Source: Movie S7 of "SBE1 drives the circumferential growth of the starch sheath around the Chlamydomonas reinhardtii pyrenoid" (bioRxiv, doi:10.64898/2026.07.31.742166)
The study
The authors film starch in living cells to learn how granules come to be arranged and shaped around the pyrenoid, the CO2-fixing compartment in the chloroplast. They compare wild-type cells, a mutant in the starch branching enzyme gene SBE1, and the mutant carrying SBE1-Venus.

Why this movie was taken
It is the wild-type member of that comparison, an expanded view of many cells. Cells grew in minimal medium at high CO2 (3%), then were moved to a slide under an agarose pad at air CO2 (0.04%) in continuous light. Green is STA2-mCherry, a starch marker; magenta is chlorophyll autofluorescence. The pyrenoid matrix is not labelled. Single panel. The file opens with a scroll through the z-stack at 0 min, then plays maximum projections every 20 min, then ends with a z-scroll at 240 min; changes during the scrolls are changes of depth, not time. Confocal, z-step 0.3 µm. Scale bar 10 µm.

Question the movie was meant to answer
In wild-type cells, do the number, position, shape and extent of the starch-marker signals change after the move to low CO2, and if so how?

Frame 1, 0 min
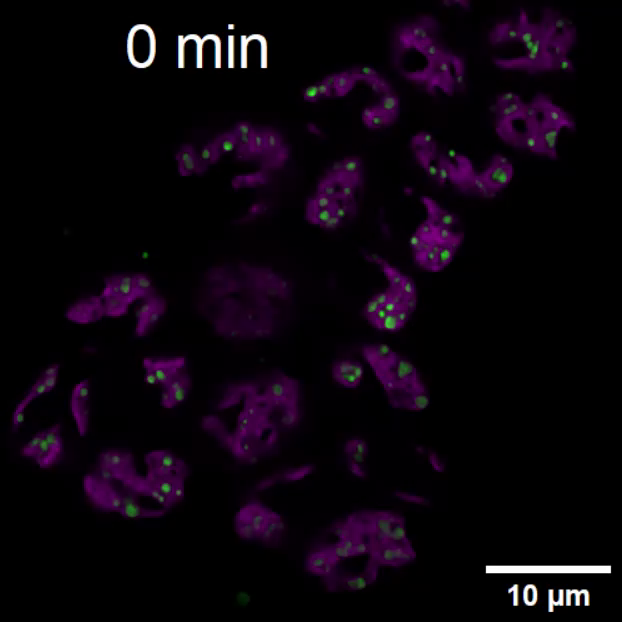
These Chlamydomonas cells each hold one cup-shaped chloroplast, outlined by chlorophyll and cut here into crescents, lobes and islands by a thin optical section. From other work, the pyrenoid at the cup's base packs Rubisco into a condensate crossed by thylakoid tubules that deliver CO2. At low CO2, cells induce a concentrating mechanism and surround the pyrenoid with curved starch plates, thought to help limit CO2 leakage. STA2 is a granule-bound starch synthase that makes amylose, so STA2-mCherry marks starch granules rather than measuring starch synthesis directly. The move from 3% to 0.04% CO2 in the light tests whether wild-type cells rearrange or reshape this starch, by new growth, by breakdown or by relocation.

At the start, most cells carry starch as separate compact granules, up to roughly 1 µm across, scattered through the chloroplast lobes, as expected for stromal starch after high CO2. A few cells have larger, angular patches or a tight cluster of granules, which could be starch already beside a pyrenoid. No continuous shell is evident, but one plane cannot exclude one at another depth or give granule totals. Nor can the dark gaps in chlorophyll be assigned to pyrenoids, since the matrix is unlabelled and nuclei or vacuoles also exclude chlorophyll.

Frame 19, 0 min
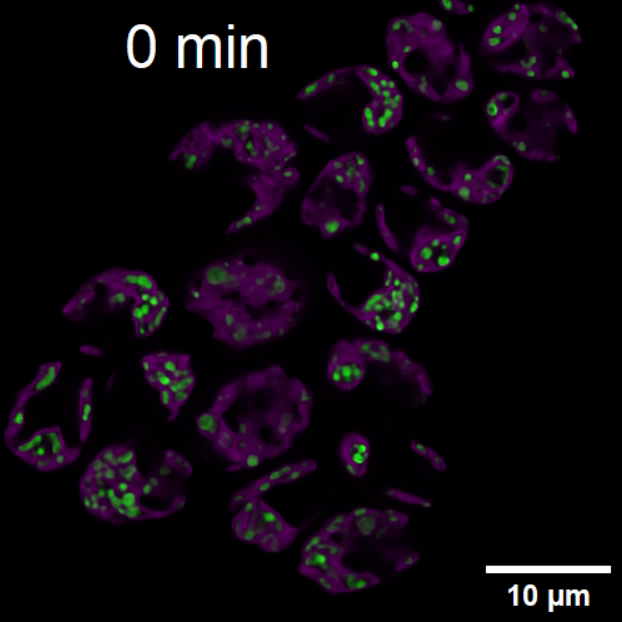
No time passes here: the focus moves deeper into the same cells, so the extra starch was already present and is not a response to low CO2. This depth cuts through the middle of many chloroplasts, showing thin lobes curving around a chlorophyll-free interior and joining a thicker base. STA2-marked granules crowd that thick region in many cells, while the lobes hold fewer, often elongated granules, perhaps flattened between thylakoids. Abundant stromal starch fits cells that fixed carbon at high CO2 with spare photosynthate.

The earlier impression that no shell was evident needs qualifying: in one cell at the upper right, STA2 signal now partly outlines a chlorophyll-poor oval about 2 µm across inside the thick lobe, and a neighbour has a similar gap with a granule at its edge. These are probably pyrenoids with some starch already around them, though the matrix is unlabelled. So the baseline is mixed: mostly dispersed granules, with partial sheaths in a few cells.

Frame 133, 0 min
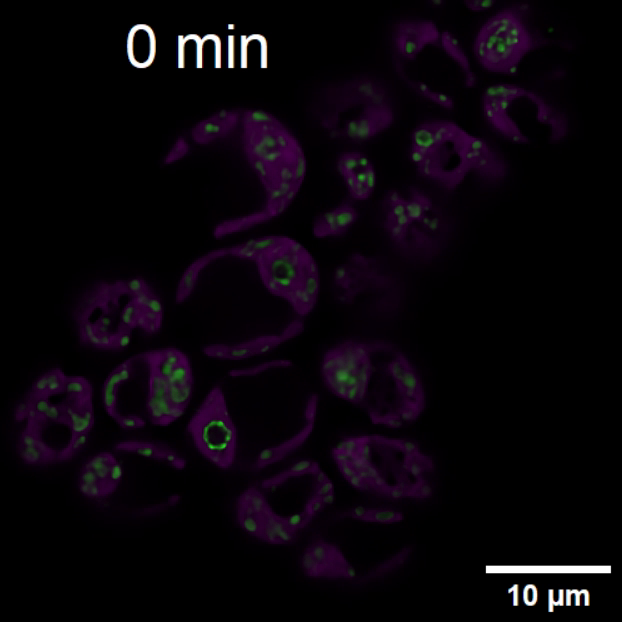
No time passes here either: the focus moves through other depths of the same cells, and it shows that some wild-type cells already have nearly complete starch shells at 0 min. In one lower-central cell, STA2 traces a thin, beaded ring about 2 µm across around a chlorophyll-poor core in the thick chloroplast base, almost certainly a sheathed pyrenoid. The large upper-left cell has a thick, open-sided ring. The large cell between them has a less even one, which becomes a mottled patch at greater depth, as expected when a section grazes a curved shell made of several plates. In the top-right cell, small granules stand in a circle around a dark core.

Sheathing at baseline is therefore more widespread than shallow planes suggest, and it takes several forms. The cell with the sharpest ring has few stromal granules, whereas many neighbours remain granule-rich. Perhaps these cells differ in cell-cycle stage or had begun responding before imaging; high-CO2 cells can also retain some pyrenoid starch. Any low-CO2 response must therefore be judged cell by cell. The dimming at depth is optical, not starch loss.

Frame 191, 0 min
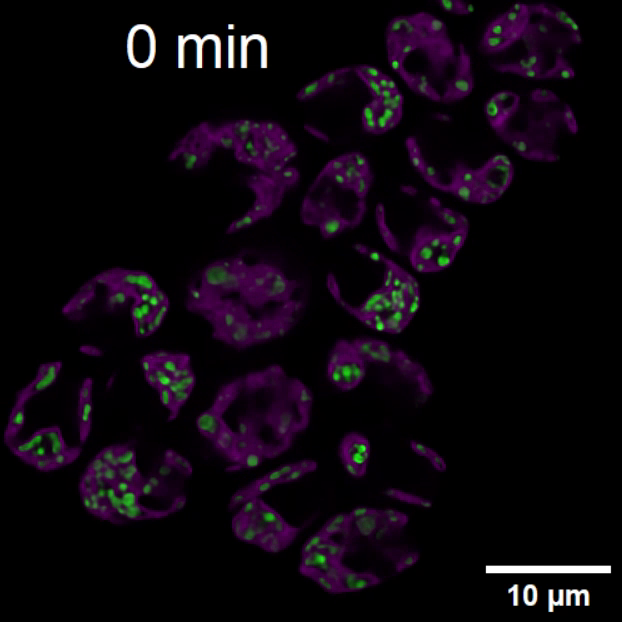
No time passes here. The focus sweeps back through the same cells to the depth of the second note, because the upper-right pair with starch-edged, chlorophyll-poor ovals comes back into view. These should not be counted as new pyrenoids.

In the large upper-left cell, patchy STA2 signal opens again into a ring about 2 µm across, becomes a thick cup open on one side, then breaks into scattered granules. That sequence fits a hollow, uneven shell with a gap, probably made of plates that do not fully meet. The top-right cell's circle of granules opens and closes in the same way.

Many smaller cells pack their thick base with rounded granules, yet several of these also press starch against a dark core: the far lower-left cell, two right-hand cells and the lowest cell have thick granules or a short plate along part of its edge. So much pyrenoid starch is already present before the low-CO2 response, but as coarse, incomplete pieces. Some single granules of about 1 µm have a brighter rim, perhaps because STA2 sits mainly at their surface, so a small ring alone is not evidence of a pyrenoid.

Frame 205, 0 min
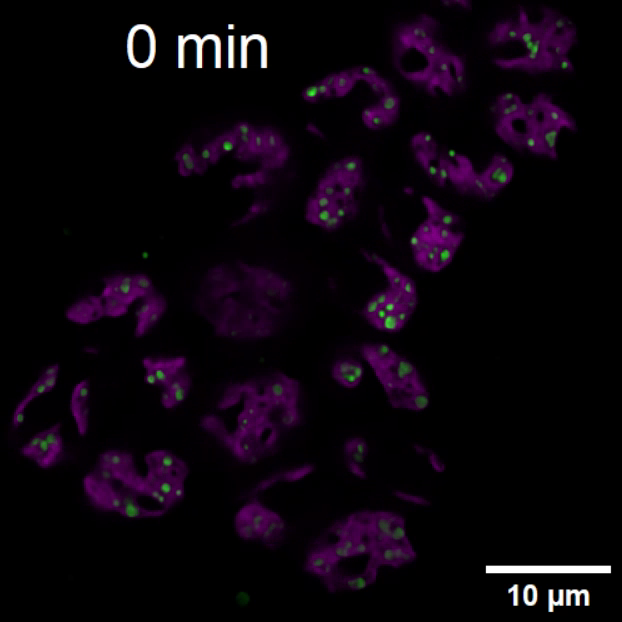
No time passes here. The focus moves from mid-cell toward one face of the cells, so granules vanishing from view are not being broken down. At this depth the section skims the peripheral chloroplast, which appears as broad, perforated sheets instead of thin lobes. Several of its chlorophyll-free holes have no STA2 edge, so they are more likely gaps between lobes than pyrenoids. Mostly separate, rounded granules sit in these sheets, more sparsely than in the thick base, so stromal starch reaches the cell periphery too.

The starch-edged oval in the upper-right cell loses its dark core and ends as a compact STA2 patch about 1 µm across. A hollow shell capped by starch at this pole would do this, strengthening the case for a sheathed pyrenoid. In its neighbour, the gap with a granule at its edge gives way to two short, bar-like granules, perhaps plates over that pyrenoid or simply nearby stromal starch.

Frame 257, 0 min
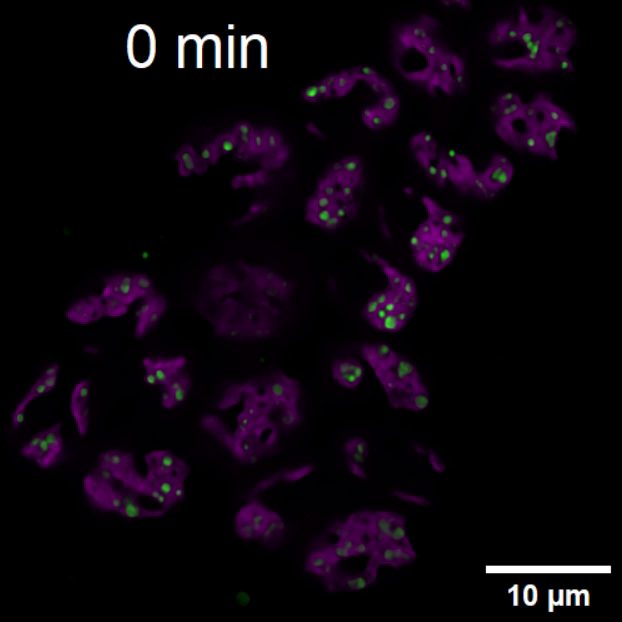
The wild-type cells show no change here: the same optical section of the same 0 min stack stays on view, with every granule and chloroplast lobe in place. Because no biological time passes, this stillness does not show that starch is stable or that cells are slow to respond to low CO2.

The baseline stands as before: mostly separate, rounded STA2-marked granules spread through the stroma, and starch-sheathed pyrenoids in a few cells at other depths. Since this section skims the edge of many chloroplasts, it misses most of the thick bases where those sheaths were found, so their absence here says nothing about the pyrenoids. The large, faint central cell, with almost no STA2 signal, is probably largely out of this plane and should not be counted as starch-poor.

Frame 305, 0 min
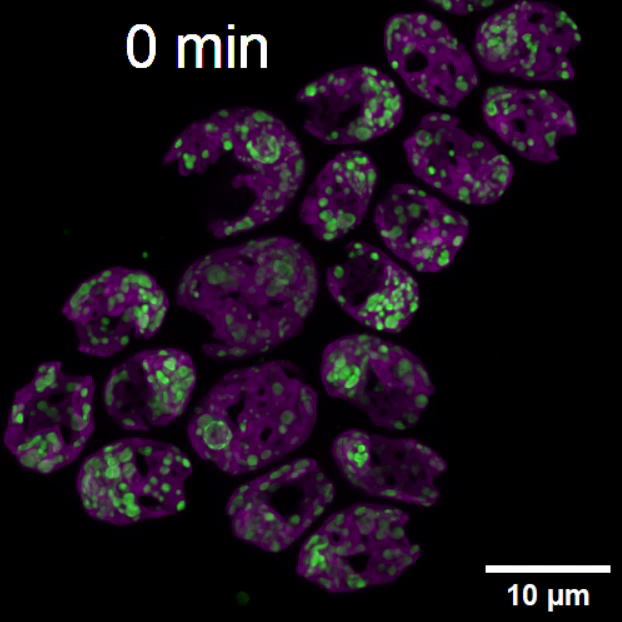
The cells have not made starch here: no time passes, and the view switches from one section to a maximum projection, which combines STA2-marked granules from all 14 imaged planes, about 4 µm of depth. This is the fullest 0 min baseline for the time course, though not quite whole cells, because the large central cell still runs on below the deepest plane. Most cells hold dozens of separate granules, often densest in the thick chloroplast base and sparser in the lobes, consistent with starch stored during growth at high CO2.

The lower-central cell keeps its sharp ring about 2 µm across, as a hollow shell would in projection, because its walls are brightest edge-on. The large upper-left cell keeps a patchier ring. Elsewhere, overlapping granules hide partial sheaths, so crowded bases without a ring do not prove a bare pyrenoid. The large central cell does contain many granules and some broad, dim patches, confirming that it lay mostly outside the earlier section.

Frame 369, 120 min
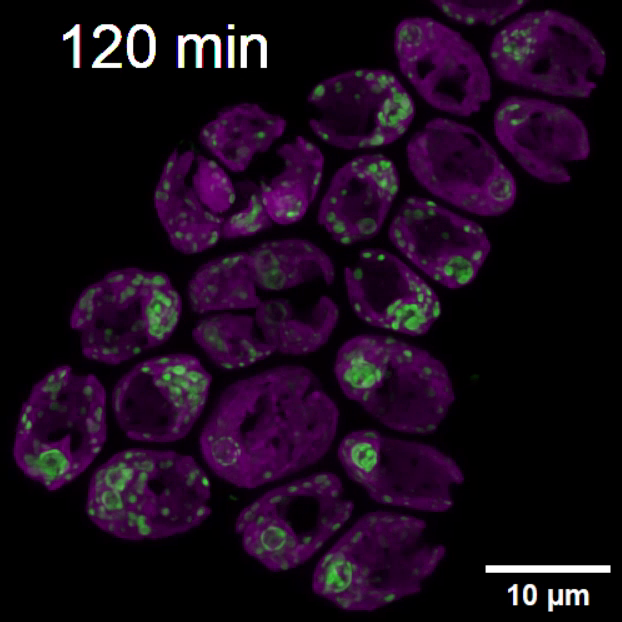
Over two hours at low CO2, most undivided cells shift starch from scattered stromal granules to the pyrenoid. The change is slight by 40 min and clear from 80 min, as rings or compact shells about 2 µm across emerge in the chloroplast base while lobe granules shrink or vanish. Upper-right cells lose nearly all stromal granules and some pyrenoid signal as well, while several neighbours keep both; under the same illumination, bleaching alone cannot explain this. The lower-central cell keeps its ring, now fainter and more beaded, as its stromal granules disappear.

Stromal starch is probably broken down while new plates form at the pyrenoid, though sampling every 20 min cannot exclude granule movement or STA2 switching granules.

The two largest cells are dividing: their chloroplasts cleave into halves, then smaller parts. The upper-left shell stretches by 20 min, lies in one half as a patchy oval at 60 min and is a loose cluster by 80 min. The central cell shows one ring at 60 min, two adjoining rings at 80 min and rings in both halves by 120 min, as if sheath and pyrenoid divide together; in other work most daughters inherit the matrix by fission [PMC10473226]. These cells mix division with the CO2 response.

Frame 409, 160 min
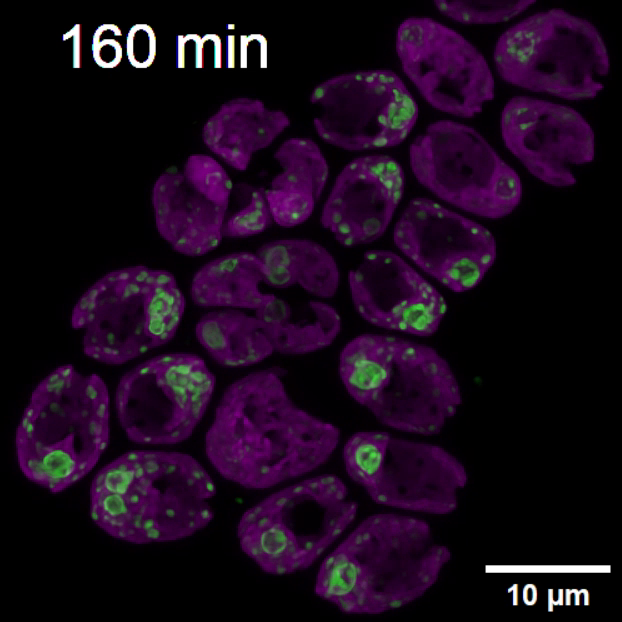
Undivided cells keep consolidating starch around the pyrenoid. In the cell to the right of the dividing central group, a loose cluster of granules resolves into a compact shell by 160 min. At lower left, two adjoining rings sharpen: perhaps two pyrenoids, or one sheath with compartments. Lobe granules persist in several cells, so the shift is incomplete.

The central cell's right-hand daughters keep the faint rings they had at 120 min, a touching pair in the upper one. The left-hand daughters build more visibly: their stromal granules thin out while a diffuse patch in the lower one condenses into an oval, and a compact patch appears in the upper one. Both probably re-form a sheath around a new or inherited pyrenoid.

The lower-central cell does the opposite: its ring fades by 140 min and is gone by 160 min, as its chloroplast becomes deeply notched. It is probably starting division; in other work, pyrenoid matrix partly disperses around division [PMC10473226], which could leave the sheath open to breakdown. Neighbouring shells stay bright, so bleaching alone is unlikely. The ring lay near the deepest imaged planes, but it kept its width while fading, so sinking out of view is less likely than loss.

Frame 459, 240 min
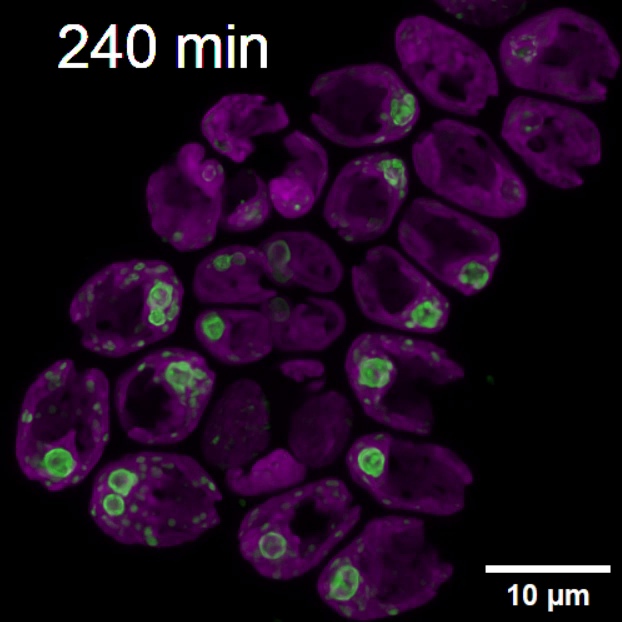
Low-CO2 wild-type cells continue their shift to pyrenoid starch at different rates. In the cells right of the dividing central group, most remaining lobe granules disappear, leaving compact STA2-marked shells. At the left edge, clustered granules resolve into two adjoining rings, while lobe granules shrink but persist. Shells look smoother and more closed, probably because plates grow and meet around the condensate as stromal starch is broken down.

The central daughters strengthen sheaths unequally: the lower-left one turns its dim oval into a bright shell mainly by 200 min, the upper-left one ends with two small adjoining bodies, and the right-hand ones stay fainter. In one product of the upper-left dividing cell, a thin, open arc closes into a small ring by 200–240 min.

The lower-central cell was indeed dividing. Its chloroplast is deeply cleft at 180 min, halved by 200 min and in several parts by 240 min, with only sparse STA2 specks and no ring. Its daughters have not visibly re-formed sheaths. The upper-right cells also diverge: their pyrenoid signal keeps fading, to well under half its starting brightness, while other shells hold or brighten. Carbon supply, light or STA2 abundance may differ there.

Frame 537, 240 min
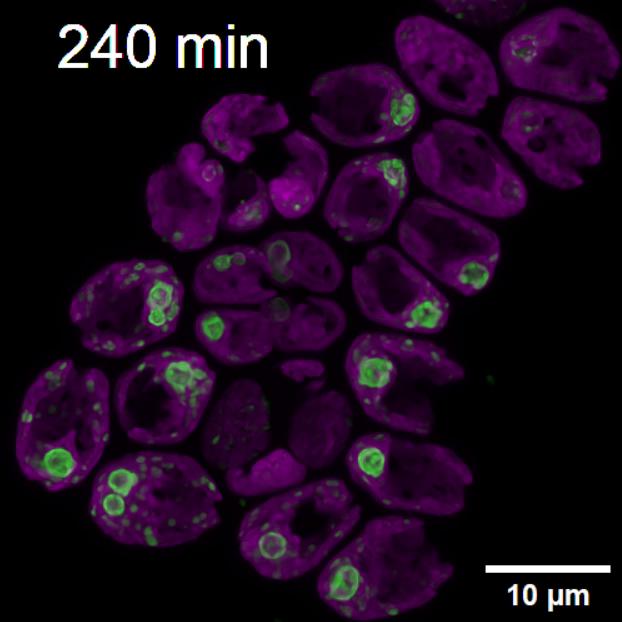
The wild-type cells show no change here: the same 240 min projection stays on view, so no biological time passes and the stillness does not mean the response has reached a plateau.

As an endpoint, it shows most undivided cells carrying one dominant STA2-marked body, about 2 µm across, in the chloroplast base. Many appear as bright-edged rings, consistent with hollow shells around an unlabelled pyrenoid, while others remain lumpy, with granules still clustered against them, perhaps plates that have not yet fitted together. The shift is not complete, because several left-hand and lower cells still hold many small lobe granules beside well-formed shells. Sheath formation therefore does not require the stromal starch to be used up first. Conversely, some upper-right cells have almost no lobe granules yet only faint, broken rings, so losing stromal starch does not guarantee a strong sheath.

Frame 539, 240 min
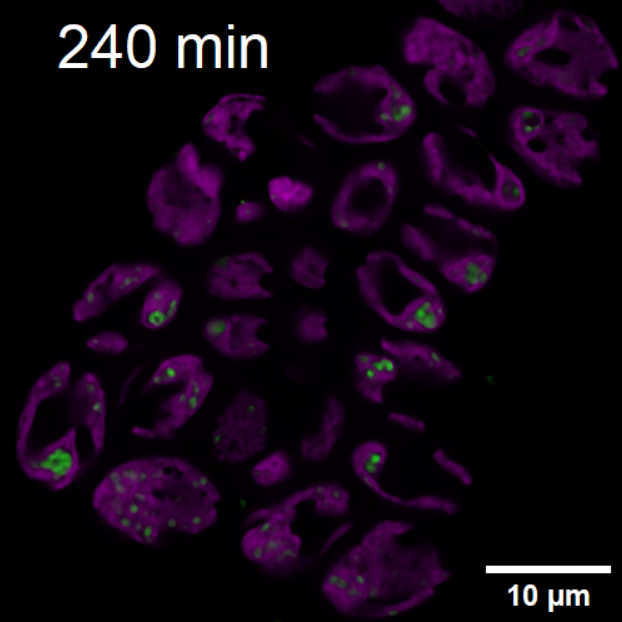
The cells have not lost their sheaths: no time passes, and the view switches from the 240 min projection to one thin section, which misses or only grazes many pyrenoids. Sheaths that looked continuous in projection appear here as separate pieces. In two right-hand cells, STA2 resolves into two to four bright granules or short plates, and the far lower-left cell shows a mottled patch, as expected when a section skims the cap of a shell made of abutting plates. This plane alone cannot tell whether those shells close farther in.

At the left edge, only the smaller of the two adjoining bodies appears, as a thick ring around a dark core beside a bar-like granule, so the two lie partly at different depths. In an upper-right cell, STA2 edges part of a chlorophyll-poor oval, probably a pyrenoid with an incomplete sheath; a neighbouring hole has no STA2 rim. Small lobe granules remain abundant in the lower-left two-ring cell, confirming incomplete loss of stromal starch.

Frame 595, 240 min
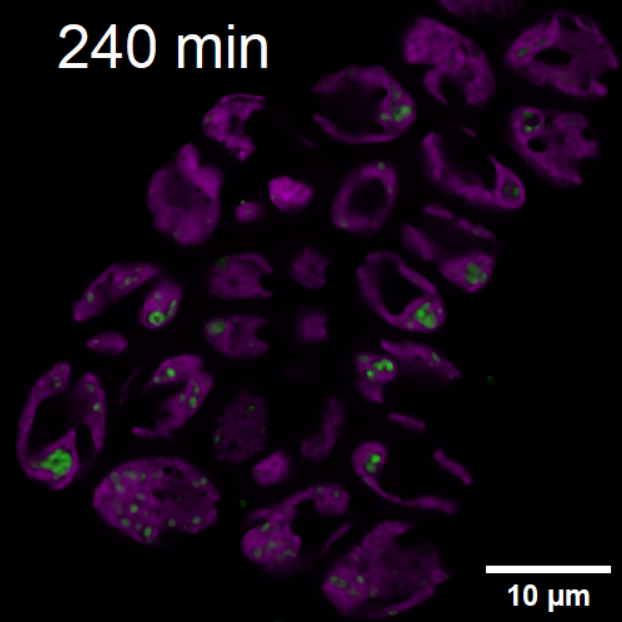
The wild-type cells show no change here: the same thin section of the 240 min stack stays on view, with every STA2-marked granule, plate and chloroplast lobe in place. No biological time passes, so this stillness does not show that starch remodelling has stopped.

Neighbouring cells are cut differently at this depth. The section passes through the lobes and base of the far lower-left cell, where STA2 is concentrated in one mottled patch at the chloroplast base, with only a few dim granules in its lobes. In the adjacent cell, whose two rings lie outside this section, it skims the peripheral chloroplast sheet, exposing many small, separate granules. The contrast is therefore largely one of position and not proof of different starch reserves: the 240 min projection showed lobe granules in both cells. One section cannot give whole-cell starch totals, and cells with little STA2 signal here should not be scored as lacking a sheath.

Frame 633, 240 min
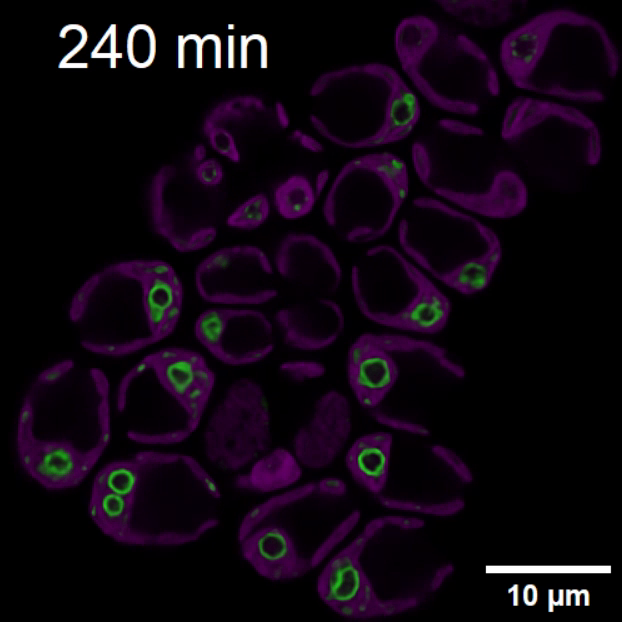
No time passes here. As the focus moves toward mid-cell, thin sections show that most undivided cells end with their pyrenoids in hollow, nearly continuous starch shells, just under 2 µm across, around chlorophyll-poor cores. In the right-hand cells, the bright pieces seen earlier merge into rings, so the closed look in projection was real. One ring is polygonal, as flattish plates meeting at corners would make it; narrow seams would not be resolved. At far lower left, the patch opens into a ring and closes again, as a capped shell would.

The lower-left pair are two separately walled rings, about 1.6 and 1.3 µm across, favouring two pyrenoids over one divided sheath. The left-edge cell's larger body also opens into a hollow ring above its smaller one, so this arrangement is not unique.

The central group's lower-left daughter has a true hollow shell and its upper-left sister a smaller one; the right-hand sisters show none at these depths. Several upper cells have only dotted or faint STA2 around dark cores, so sheathing remains uneven.

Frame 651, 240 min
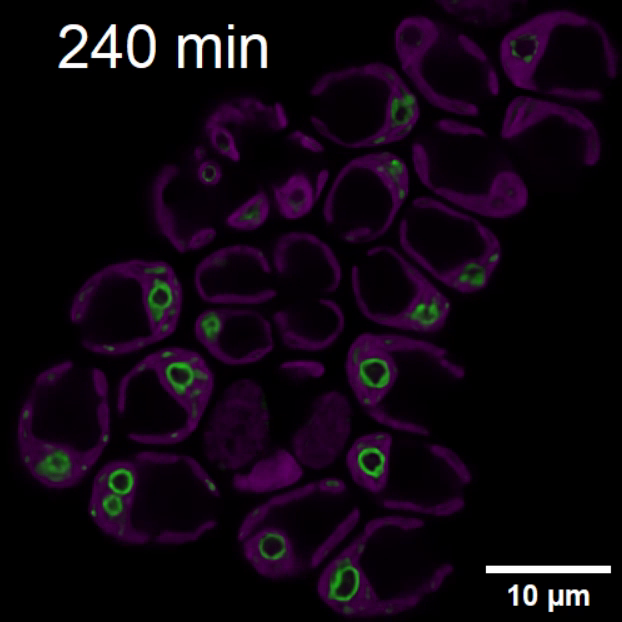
No time passes here: the focus shifts slightly deeper through the same 240 min cells, so these differences describe shell structure and not remodelling. In the two-ring cell, the lower ring shrinks and thickens while the upper stays open around its core. The section is nearing the pole of one closed shell but not the other, which supports two separately walled pyrenoids. At far lower left, the ring closes into a patch, its starch cap.

The top-right cell's dotted sheath now reads as a thin, angular, more connected outline with brighter beads around a dark core. It is probably made of small, thin plates with gaps between them, and it remains much weaker than the lower cells' shells. In the lowest cell, the inner fold opens into an oval, thicker on one side, so plate thickness varies within one sheath.

The thin lobes of the central group's right-hand daughters, and not their bases, are cut at this depth, so their pyrenoids cannot be judged here.

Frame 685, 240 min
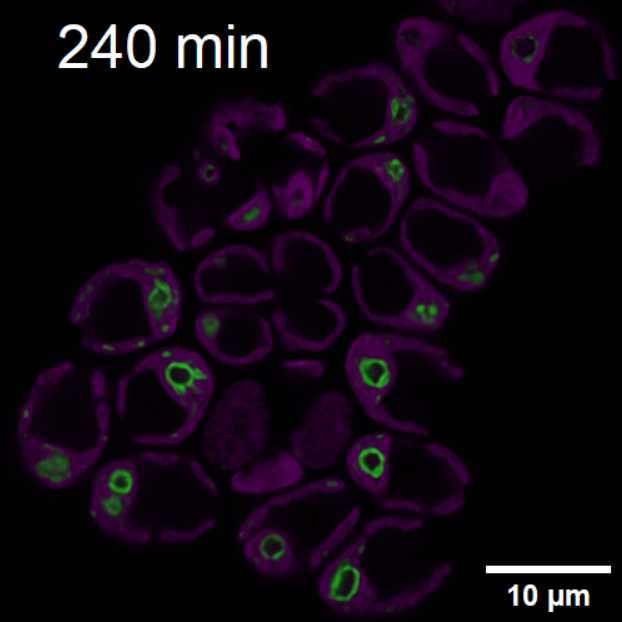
No time passes here. The focus steps one section deeper through the same cells, and the new plane shows how starch is packed against the pyrenoid as well as around it. In the left-hand cell above the two-ring cell, short STA2-marked bars project from one side of an angular shell. They are probably neighbouring stromal granules or plates that abut the sheath without lying flush with it. In an upper cell just above the central group, a cluster of granules resolves into a small, many-sided ring, so some lumpy bodies are shells of thick pieces, cut here near one end.

The lower of the paired rings closes into a patch while the upper stays hollow, and the central group's lower-left daughter loses its core in the same way, as expected near the poles of closed shells.

The upper-left dividing cell's products differ in this plane: one has a thin ring little over 1 µm across, probably a small sheathed pyrenoid, and another a compact bar. The central group's right-hand daughters are still cut only through their lobes, away from the rings seen in projection.

